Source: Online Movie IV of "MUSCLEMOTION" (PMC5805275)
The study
The authors build open-source ImageJ software that measures movement in videos of heart cells and heart tissue from changes in pixel intensity between frames, and compare it with established methods in several preparations, from single cells to whole hearts.

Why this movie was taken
It is an example recording of a 3D cardiac organoid, made of cardiomyocytes and endothelial cells both derived from human pluripotent stem cells. Single panel, phase contrast, greyscale, no fluorescent marker, 576 by 542 pixels. No drug treatment is indicated; whether this organoid was electrically paced is not stated. Frame interval, duration and scale are not given (the authors recommend more than 70 frames per second). Only about 346 of the 2001 frames are distinct, so many are repeats.

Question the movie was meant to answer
Does the organoid move, in which parts of the tissue, how much, and with what timing?

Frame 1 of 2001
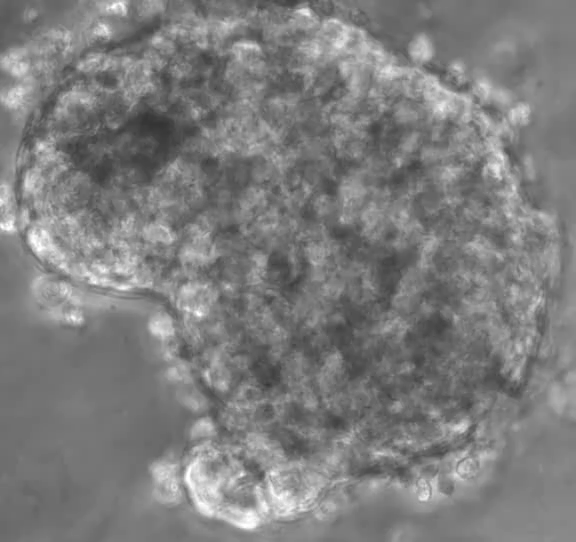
This organoid is a compact, self-assembled piece of heart-like tissue in which human stem-cell-derived cardiomyocytes supply the force and endothelial cells share the mass, though without a marker the two types cannot be told apart here. In such tissue, an action potential opens L-type calcium channels, the entering calcium releases more from the sarcoplasmic reticulum, and troponin then lets myosin pull on actin until calcium is pumped away. Gap junctions pass excitation between cardiomyocytes, while adhesions and matrix pass on the force, so even non-contracting cells can be dragged along. Immature cardiomyocytes often fire spontaneously, so a beat would not need pacing. The recording asks whether the parts of this tissue move together, how far and when.

At this moment the cells form one continuous mass, a large body joined to a side lobe across a notch, with a smooth rim that is probably flattened surface cells or matrix. The lobe's dark patch may be denser tissue or a cavity; phase contrast through such thickness cannot decide. Rounded cells clinging outside are probably shed or dying, and would move only passively. A bright-edged bud protrudes from the main body. One frame cannot show whether the tissue is relaxed or contracting, so this shape is only a provisional reference.

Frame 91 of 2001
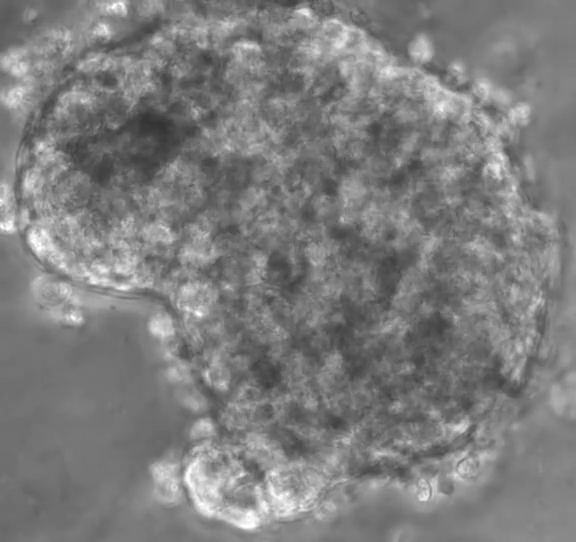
The organoid completes one whole beat in this interval, although the tissue has the same resting shape at its start and end. It lies still until about frame 41, then moves abruptly from frame 44, is most displaced near frame 49, has recovered about half by frame 56 and is almost back by frame 80. A fast rise followed by a slower decay is the signature of a twitch: calcium released within a few frames recruits myosin, and its slower removal by SERCA and the sodium-calcium exchanger lets the tissue recoil.

During the beat the lobe swings outward, away from the main body, while the lower body, the bud and the cells on the lower edge move the opposite way. The organoid therefore lengthens by about 1% along the axis from lobe to lower body. Cardiomyocytes cannot push, so shortening elsewhere, probably in depth or across the tissue, must drive this, unless the lobe is tilting. The quiet shape at both ends of the interval confirms the first frame as a relaxed baseline.

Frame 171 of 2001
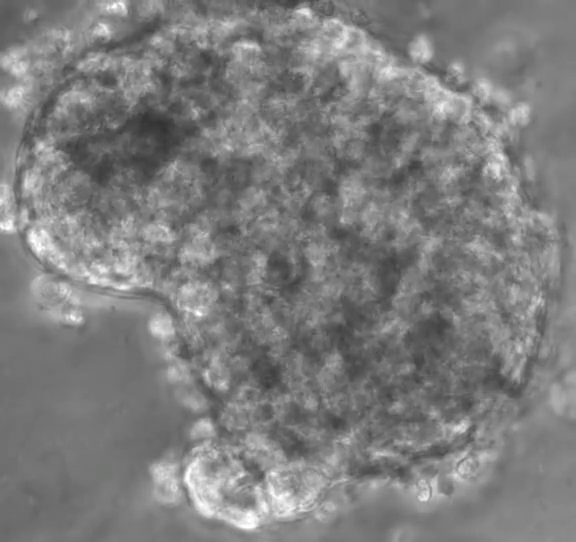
The organoid beats a second time, and is finishing its relaxation as the interval closes. The cardiomyocytes stay in diastole until about frame 144. The tissue then rises quickly from frame 147, peaks near frame 152 and recoils, so that by frame 171 only a small remnant of the displacement is left. As in the first beat, the lobe moves away from the main body while the lower body and bud go the other way, so the same regions are probably being recruited.

The two upstrokes lie about 103 frames apart, the first estimate of cycle length. The tissue is visibly displaced for only about a third of that cycle, leaving a long diastole in which calcium is low and L-type channels can recover from inactivation. The return to the same position shows that each twitch relaxes essentially completely, with no build-up of resting tension between beats. One interval cannot show whether a pacemaker or a stimulus sets the rhythm.

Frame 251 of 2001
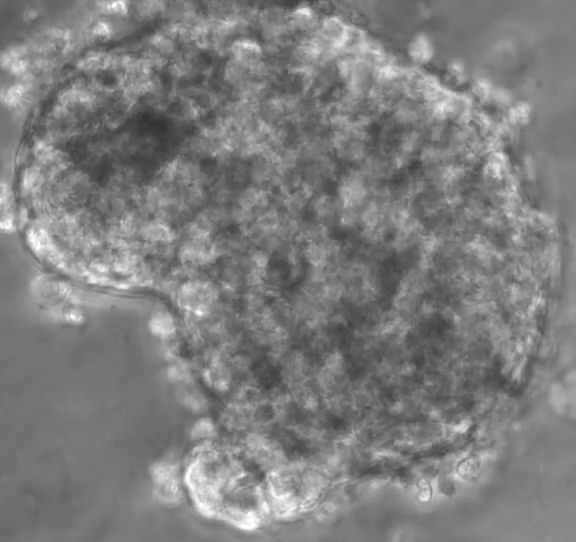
The organoid rests for most of this interval and is in the upstroke of its third beat as it closes. The last of the previous relaxation fades by about frame 185 and the cardiomyocytes then stay in diastole until about frame 246. By frame 249 the lobe has already moved about half its usual distance outward while the lower body, the bud and the lower-edge cells shift the opposite way, so frame 251 catches the tissue contracting, with calcium probably still rising and myosin still being recruited.

The upstroke comes about 103 frames after the second, as the second did after the first, so the firing is already regular. Lobe and main body begin to move within the same few frames. That suits cells coupled by gap junctions, but an electrical field stimulus would also excite both at once, so near-simultaneous movement alone cannot prove conduction across the notch.

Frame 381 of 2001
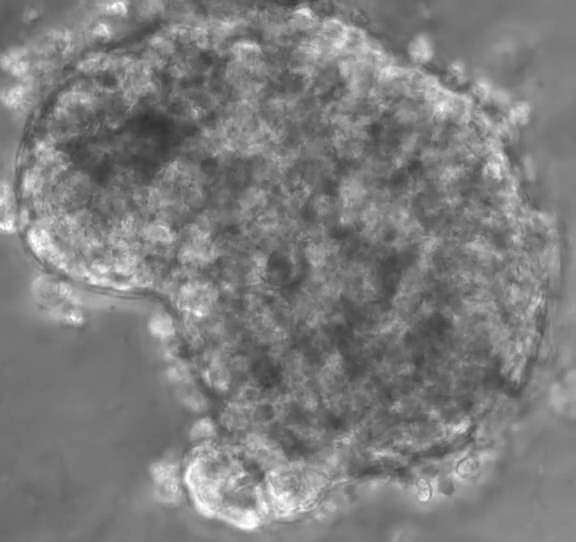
The organoid completes its third beat and then makes a fourth. The third contraction peaks near frame 255 and the tissue recoils to its resting shape by about frame 290, after which the cardiomyocytes stay quiet. The next upstroke begins near frame 353 and peaks about frame 358, and by frame 381 most of the displacement has gone again. Both twitches carry the lobe outward and the lower body and bud the other way, with the clinging cells dragged along.

The cycle is again about 103 frames, and the lobe's excursion matches earlier beats. Equal twitches at equal intervals suggest that the sarcoplasmic reticulum refills to the same level each time, so calcium release and cross-bridge recruitment repeat closely. Full return between beats means diastole is long enough for calcium removal to finish. Such regularity could come from a dominant pacemaker region or from electrical pacing.

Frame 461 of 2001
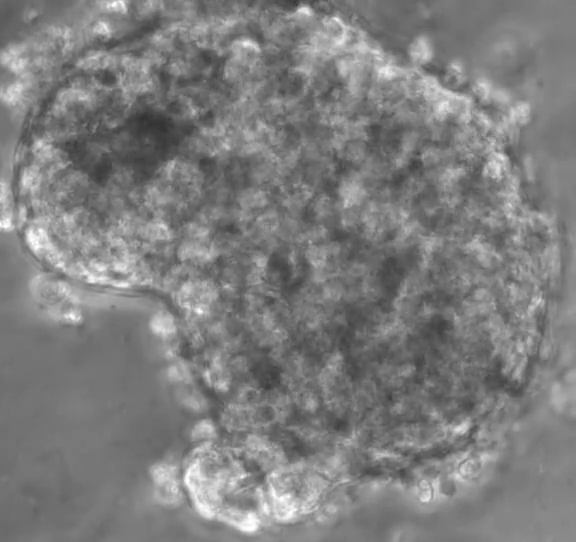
The organoid reaches the peak of its fifth beat as the interval closes. Its cardiomyocytes remain in diastole until about frame 452, then the tissue moves rapidly and is at or near greatest displacement by frame 461. Calcium has probably risen in many cardiomyocytes within a few frames, bringing myosin heads onto actin together.

The lobe and its dark patch swing outward as one, along with the rounded cells beneath it, while the lower body, bud and lower-edge cells move the opposite way. The distance between the two ends grows by about 1%. The stretch is concentrated in the neck joining lobe to body, which lengthens by roughly 3 to 4% along that axis and narrows by about 2% across it. Shortening across the neck or in depth could therefore push the lobe out, because tissue volume is nearly constant, although tilting of the lobe cannot be excluded. Five upstrokes, each about 103 frames after the last, make this a steady rhythm.

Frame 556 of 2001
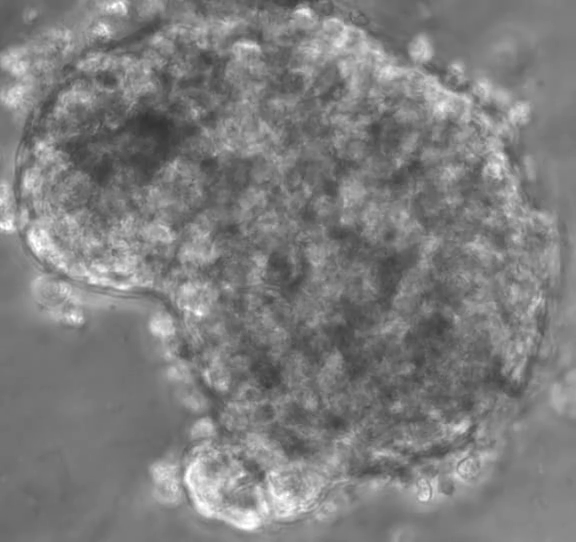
The organoid relaxes from its fifth beat and then rests. From the peak at frame 461 the lobe loses half its displacement by about frame 468 and nine tenths by about frame 491, and the lower body, bud and clinging cells return over a similar course. As calcium returns to the sarcoplasmic reticulum through SERCA and leaves through the sodium-calcium exchanger, troponin blocks myosin binding again, and stretched matrix and neighbouring cells restore the tissue's shape.

From about frame 500 the tissue lies still at the position it held before the beat, so recoil is complete and no after-contraction of the kind that spontaneous calcium release can cause is visible. Relaxation is slower than the upstroke, as expected when pumps and exchangers, rather than release channels, set the pace. Lobe and body recover nearly together, compatible with electrical coupling or a shared stimulus, though mechanical pulling would also tie them. At frame 556, one cycle after the last upstroke, the tissue is at most just starting to move.

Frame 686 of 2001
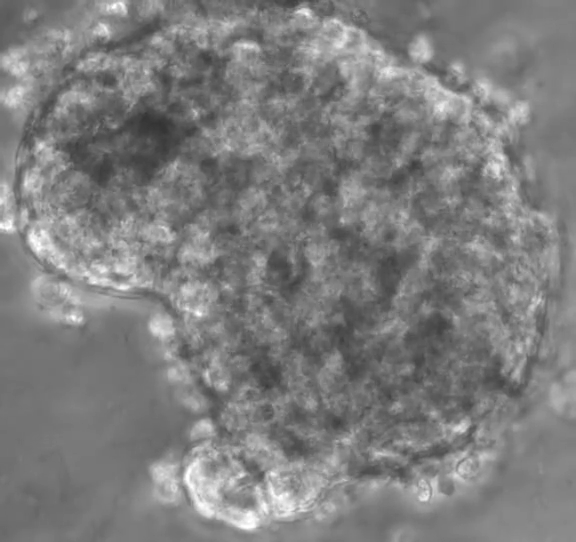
The organoid makes two complete beats, its sixth and seventh. The upstrokes fall near frames 559 and 662, each about 103 frames after the one before. Each contraction peaks about six frames later, and by frame 686 the second has almost finished relaxing. Between them the tissue lies still at its resting shape for well over half the cycle.

Both beats repeat the same movement: the lobe with its dark patch goes outward, the lower body and bud move the other way, and the loosely attached cells follow passively. The lobe's excursion stays within a few per cent of earlier beats. This suggests that the same cardiomyocytes are recruited each time and that no part drops out through conduction block, which would have changed the pattern. Tissue returns to the same place after each twitch, so resting tension is not rising as it would with calcium overload.

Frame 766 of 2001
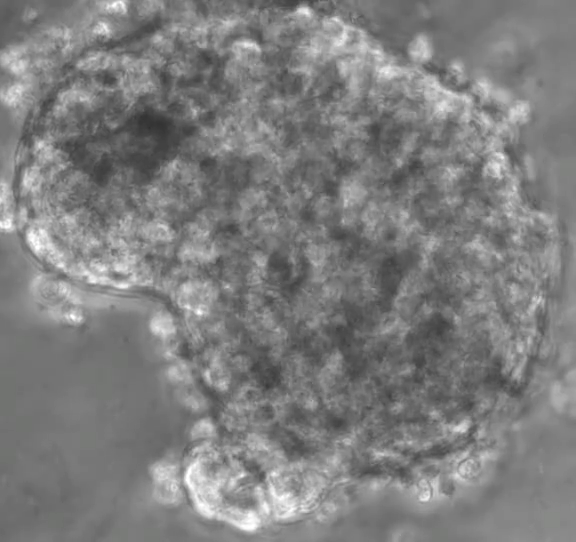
The organoid rests in diastole through most of this interval and starts its eighth beat at the end. After the last of the previous relaxation fades, the tissue holds still until about frame 761. By frame 766 it is well into the upstroke, with the lobe moving outward and the lower body and bud the opposite way. Small fluctuations in fine texture during the quiet period come without any displacement, so they are not weak contractions.

The upstroke arrives about 103 frames after the seventh. During the quiet phase, sodium and L-type calcium channels have probably recovered from inactivation and the sarcoplasmic reticulum has refilled, so the tissue is ready to respond when it is next excited. The absence of movement between beats also means that no group of cells is firing visibly on its own rhythm, as might be expected if lobe and body were uncoupled and each driven by a separate pacemaker.

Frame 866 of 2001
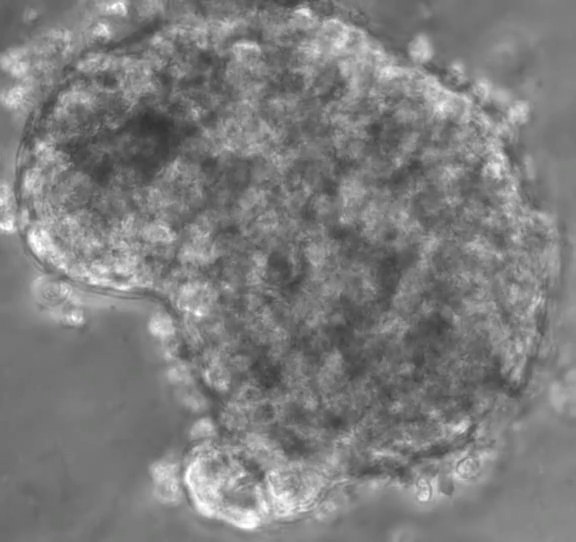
The organoid finishes its eighth beat and returns to diastole. The contraction peaks near frame 770, half of the displacement has gone about eight frames later, and the lobe, body and bud are almost back at rest by about frame 800. The cardiomyocytes then stay quiet, with cross-bridge force too low to reshape the tissue. At frame 866 the bud and a few clinging cells differ from their resting places by tiny amounts at most, about where the next upstroke is due.

Eight beats have now followed one another at about 103 frames, and the intervals differ by less than one frame. In spontaneously beating clusters of human stem-cell-derived cardiomyocytes the interval typically varies by 2 to 3% (PMC6773847), which would be two to three frames here. The rhythm is therefore steadier than usual for spontaneous firing, which favours electrical pacing, although no stimulus is visible.

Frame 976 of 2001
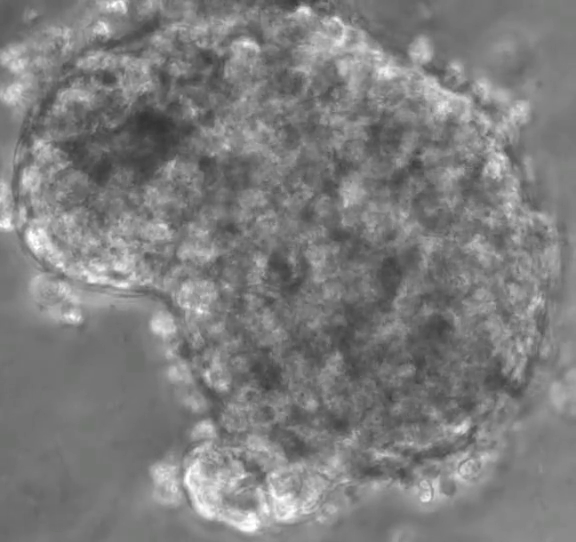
The organoid completes its ninth beat and is at the peak of its tenth as the interval closes. The ninth rises near frame 868, peaks about frame 873 and has relaxed by about frame 905. The tissue then stays in diastole, still quiet at frame 958, until the next upstroke near frame 971, and frame 976 lies at or near greatest displacement, with calcium probably high and many myosin heads engaged.

The movement repeats that of earlier beats. Cells clinging beneath the lobe shift outward with it while the lower-edge cells go the other way, so the organoid again lengthens slightly along the axis from lobe to lower body. The cycle remains about 103 frames, so five cycles separate this peak from the one at frame 461. The same regions contract in the same pattern each time, which suits fixed coupling between the cells and excitation arriving by the same route, or a stimulus reaching the whole tissue.

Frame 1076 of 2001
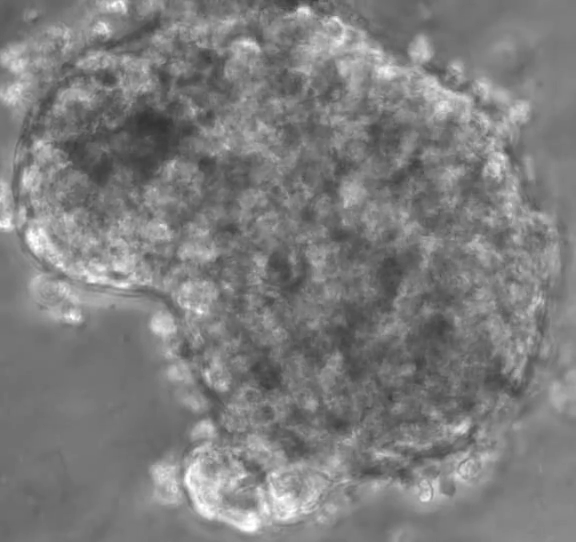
The organoid relaxes from its tenth beat, rests, and is rising into its eleventh as the interval closes. From the peak at frame 976 about half the displacement has gone by frame 984, and the lobe, lower body, bud and clinging cells are nearly back in place by about frame 1009. Calcium removal and elastic recoil are therefore essentially finished within roughly a third of the cycle.

The tissue stays quiet until about frame 1071. The next upstroke follows near frame 1074, again about 103 frames after the last, and by frame 1076 the lobe is well on its way outward. Frames 976 and 1076 look alike because both catch a contraction about one cycle apart, with a full relaxation between them, not because a contraction was held. The repeated recovery argues against contracture, in which the displaced shape would persist between beats.

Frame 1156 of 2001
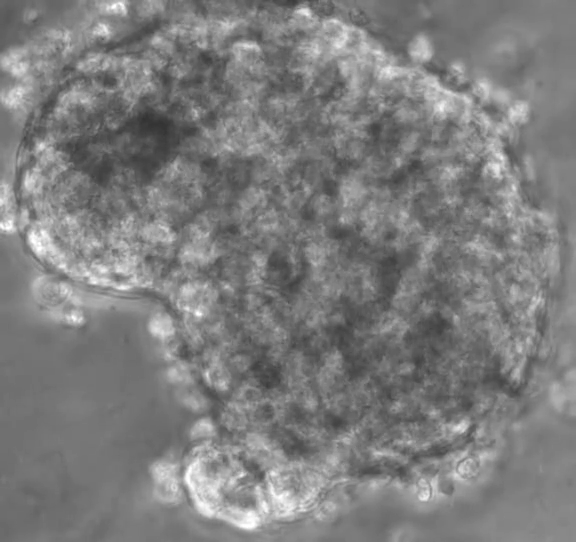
The organoid completes its eleventh beat and returns to rest. Contraction peaks near frame 1080, half of the displacement is lost within about eight frames, and the tissue is almost at its resting position by about frame 1110. For the rest of the interval the cardiomyocytes are most likely in diastole, with calcium low and few myosin heads on actin. Lobe, notch, bud and clinging cells all hold their places.

As before, the decay is fast at first and then trails off slowly. Calcium removal probably sets the early part, while the late tail may also reflect slow elastic recoil of matrix and non-contracting cells, including the endothelial ones. Movement alone cannot separate the two. The excursion of the lobe remains close to that of earlier beats, so the cells show no sign of fatigue or of a falling calcium store, and the next beat is due near frame 1177 if the rhythm holds.

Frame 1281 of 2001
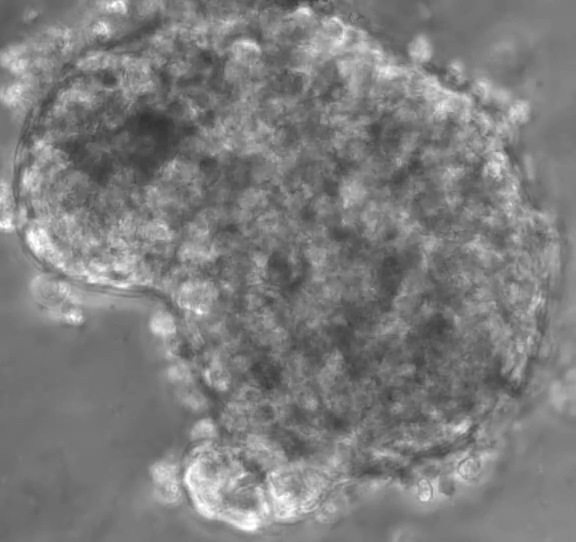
The organoid makes its twelfth beat and is rising into its thirteenth as the interval closes. The twelfth upstroke comes near frame 1177, peaks about frame 1182 and has relaxed by about frame 1212. The tissue then rests until about frame 1276. By frame 1281 its lobe is moving outward again while the lower body and bud go the other way, and the softened texture and displaced cells by the notch belong to this upstroke.

The interval is again about 103 frames. Lobe and main body begin to move within about one frame of each other, so excitation reaches both nearly together. Gap-junction conduction would do this across so small a tissue, and so would a field stimulus that excites all the cells at once. A separate, uncoupled pacemaker in each part would be expected to drift out of step over so many beats, and that has not happened.

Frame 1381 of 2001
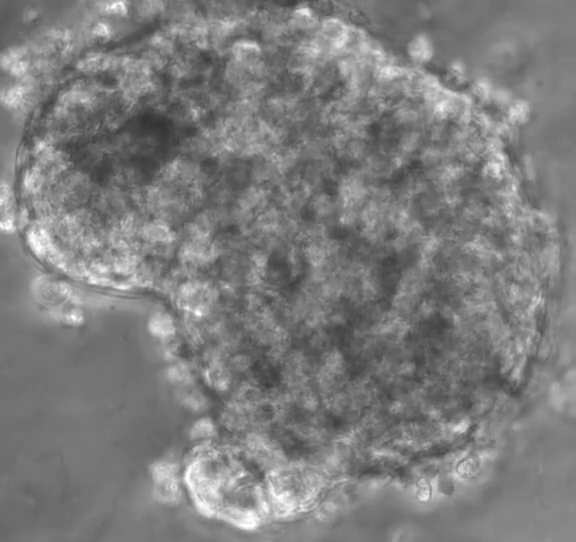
The organoid completes its thirteenth beat and rests. The contraction peaks near frame 1285, half of it has gone within about eight frames, and the tissue is almost back in its resting place by about frame 1315. The softening seen at frame 1281 clears because the tissue stops moving as its cardiomyocytes relax. Diastole then lasts until the end of the interval. By frame 1381 a few cells by the notch and along the lower edge have moved by a barely detectable amount, which may be the foot of the next upstroke, since a cycle of about 103 frames places it near frame 1383.

The recovered shape shows no inward creep, so resting tension has not increased over thirteen beats. Strong and nearly equal beats at this rate suggest that the cardiomyocytes keep calcium entry and removal in balance from cycle to cycle.

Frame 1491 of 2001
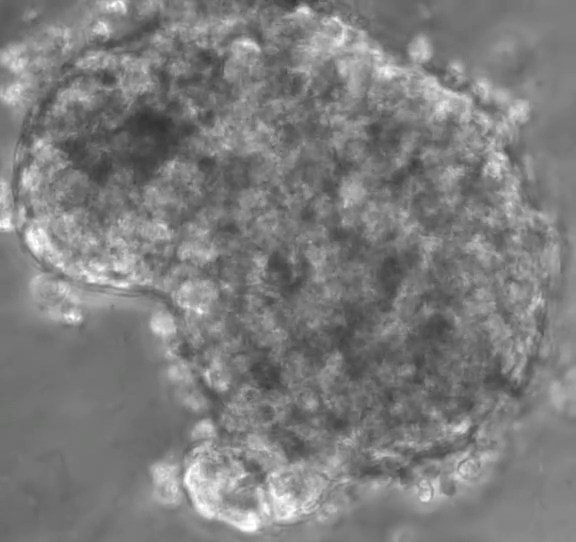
The organoid beats twice here, its fourteenth and fifteenth, and the second is close to its peak at frame 1491. The fourteenth rises near frame 1383, peaks about frame 1389 and is almost relaxed by about frame 1415. The tissue is then in diastole until about frame 1483, when calcium again probably rises and myosin engages. Clinging cells beneath the lobe shift outward with it, while the lower-edge cells and bud move the other way.

The beat again follows the last by about 103 frames and covers the same distance as earlier ones. The lobe's resting position has meanwhile moved outward by roughly a sixth of one beat's excursion since about frame 449, more than the rest of the tissue. That slow settling is probably passive, through viscous matrix or a shift of the organoid on its support, because it builds up over many cycles and leaves the twitch size unchanged.

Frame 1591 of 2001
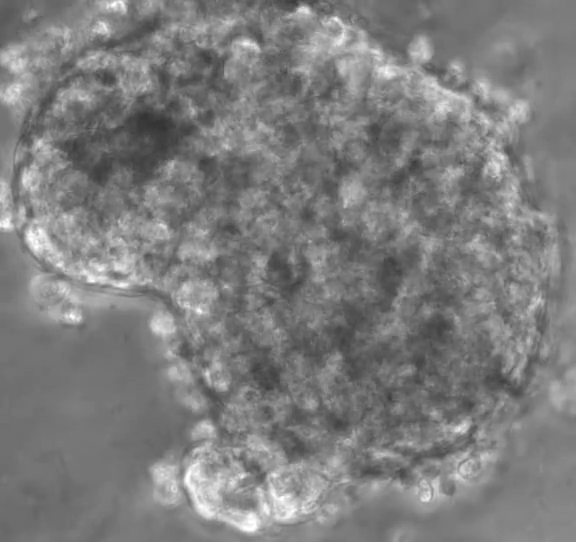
The organoid relaxes fully from its fifteenth beat, rests, and is contracting again as the interval closes. The fifteenth peaks near frame 1492, has lost about half its displacement by frame 1500 and is nearly back at rest by about frame 1525. The cardiomyocytes then stay in diastole until about frame 1586. The sixteenth upstroke crosses its midpoint near frame 1590, so at frame 1591 the lobe is already moving outward and the lower body the opposite way, with calcium probably still rising.

Frames 1491 and 1591 show similar positions because both fall within a contraction about one cycle apart. The tissue between them lies at rest, so this is not a sustained contraction. The softer texture in the lobe at frame 1591 comes with this movement. The steady 103-frame cycle continues without a missed or early beat, as expected of paced tissue or of a very stable pacemaker.

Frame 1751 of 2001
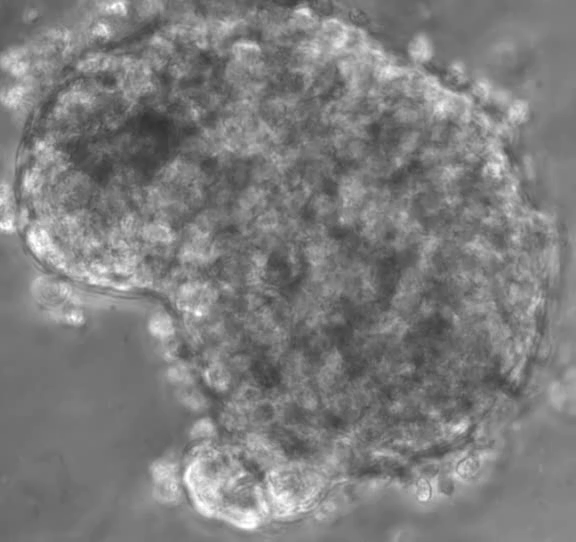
The organoid completes its sixteenth beat and makes its seventeenth before resting. The sixteenth peaks near frame 1595 and has relaxed by about frame 1630. The next upstroke comes near frame 1692 and peaks about frame 1697, with the lobe moving outward and the lower body and bud the other way, and the tissue is almost back at rest by about frame 1727. Both beats keep the 103-frame cycle.

The cardiomyocytes are most likely in diastole from then until the end. At frame 1751 fine detail in the lobe, main body and bud is redrawn, but none of these parts moves appreciably, so this is a refresh of the video encoding and not a weak contraction. Real beats differ from it in carrying the lobe and lower body apart and then letting them return. The tissue has now beaten seventeen times with nearly constant excursion, showing no visible fatigue, contracture or extra beats.

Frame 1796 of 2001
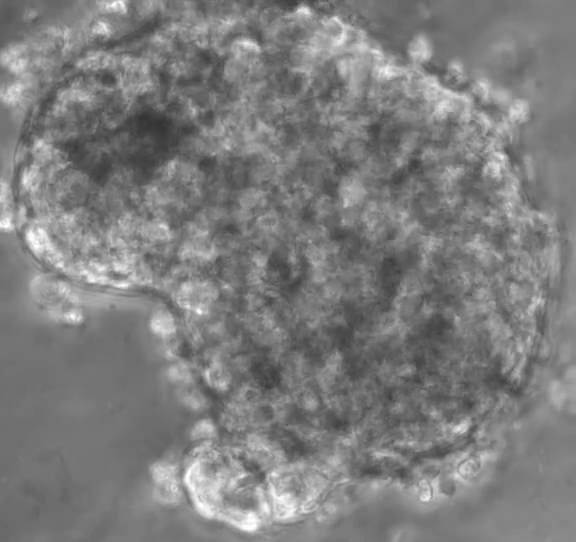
The organoid is in the upstroke of its eighteenth beat at the very end of this interval, after resting through frame 1789. By frame 1796 the lobe's free rim and the cell clinging beneath it are shifting outward, while the lower body, the bud and the cells on the opposite lower edge move the other way. These opposed shifts have the direction and speed of every earlier upstroke, and they begin about 103 frames after the seventeenth, so calcium is probably rising and myosin engaging.

The widening is therefore the contracting phase and not recoil: in each cycle the tissue widens within a few frames and narrows again several times more slowly, as a twitch does. Cardiomyocytes shortening in depth or across the neck between lobe and body would squeeze the tissue outward along its long axis. Before this beat the tissue lay still, so no earlier weak contraction was being held.

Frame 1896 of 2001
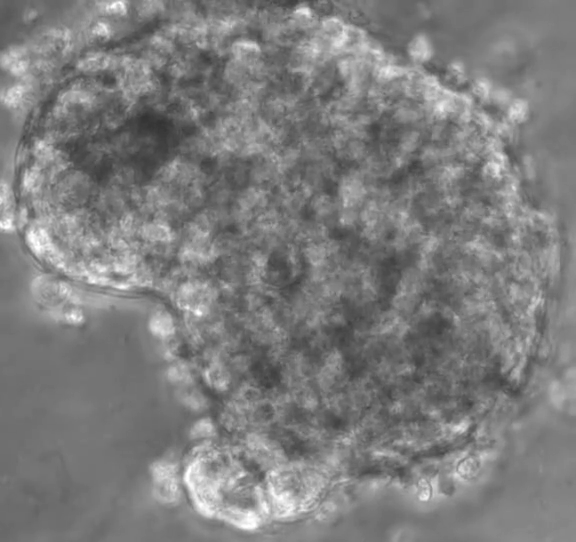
The organoid completes its eighteenth beat and returns to rest. Displacement peaks about frame 1801, half of it is gone by about frame 1808, and the lobe, lower body, bud and clinging cells are nearly back by about frame 1835. The cardiomyocytes then stay in diastole, with calcium low and few myosin heads pulling. By frame 1896 cells by the notch and along the lower edge may differ by a barely detectable amount, close to when the next upstroke is due.

Frames 1796 and 1896 resemble each other because each lies near the start of an upstroke, one cycle apart, while a whole contraction and relaxation passes between them. The lobe's resting place now lies about a quarter of one beat's excursion outside its position near frame 449. The other parts have shifted less, so the slow settling is mostly local to the lobe. It doesn't accompany weaker beats, and is probably mechanical.

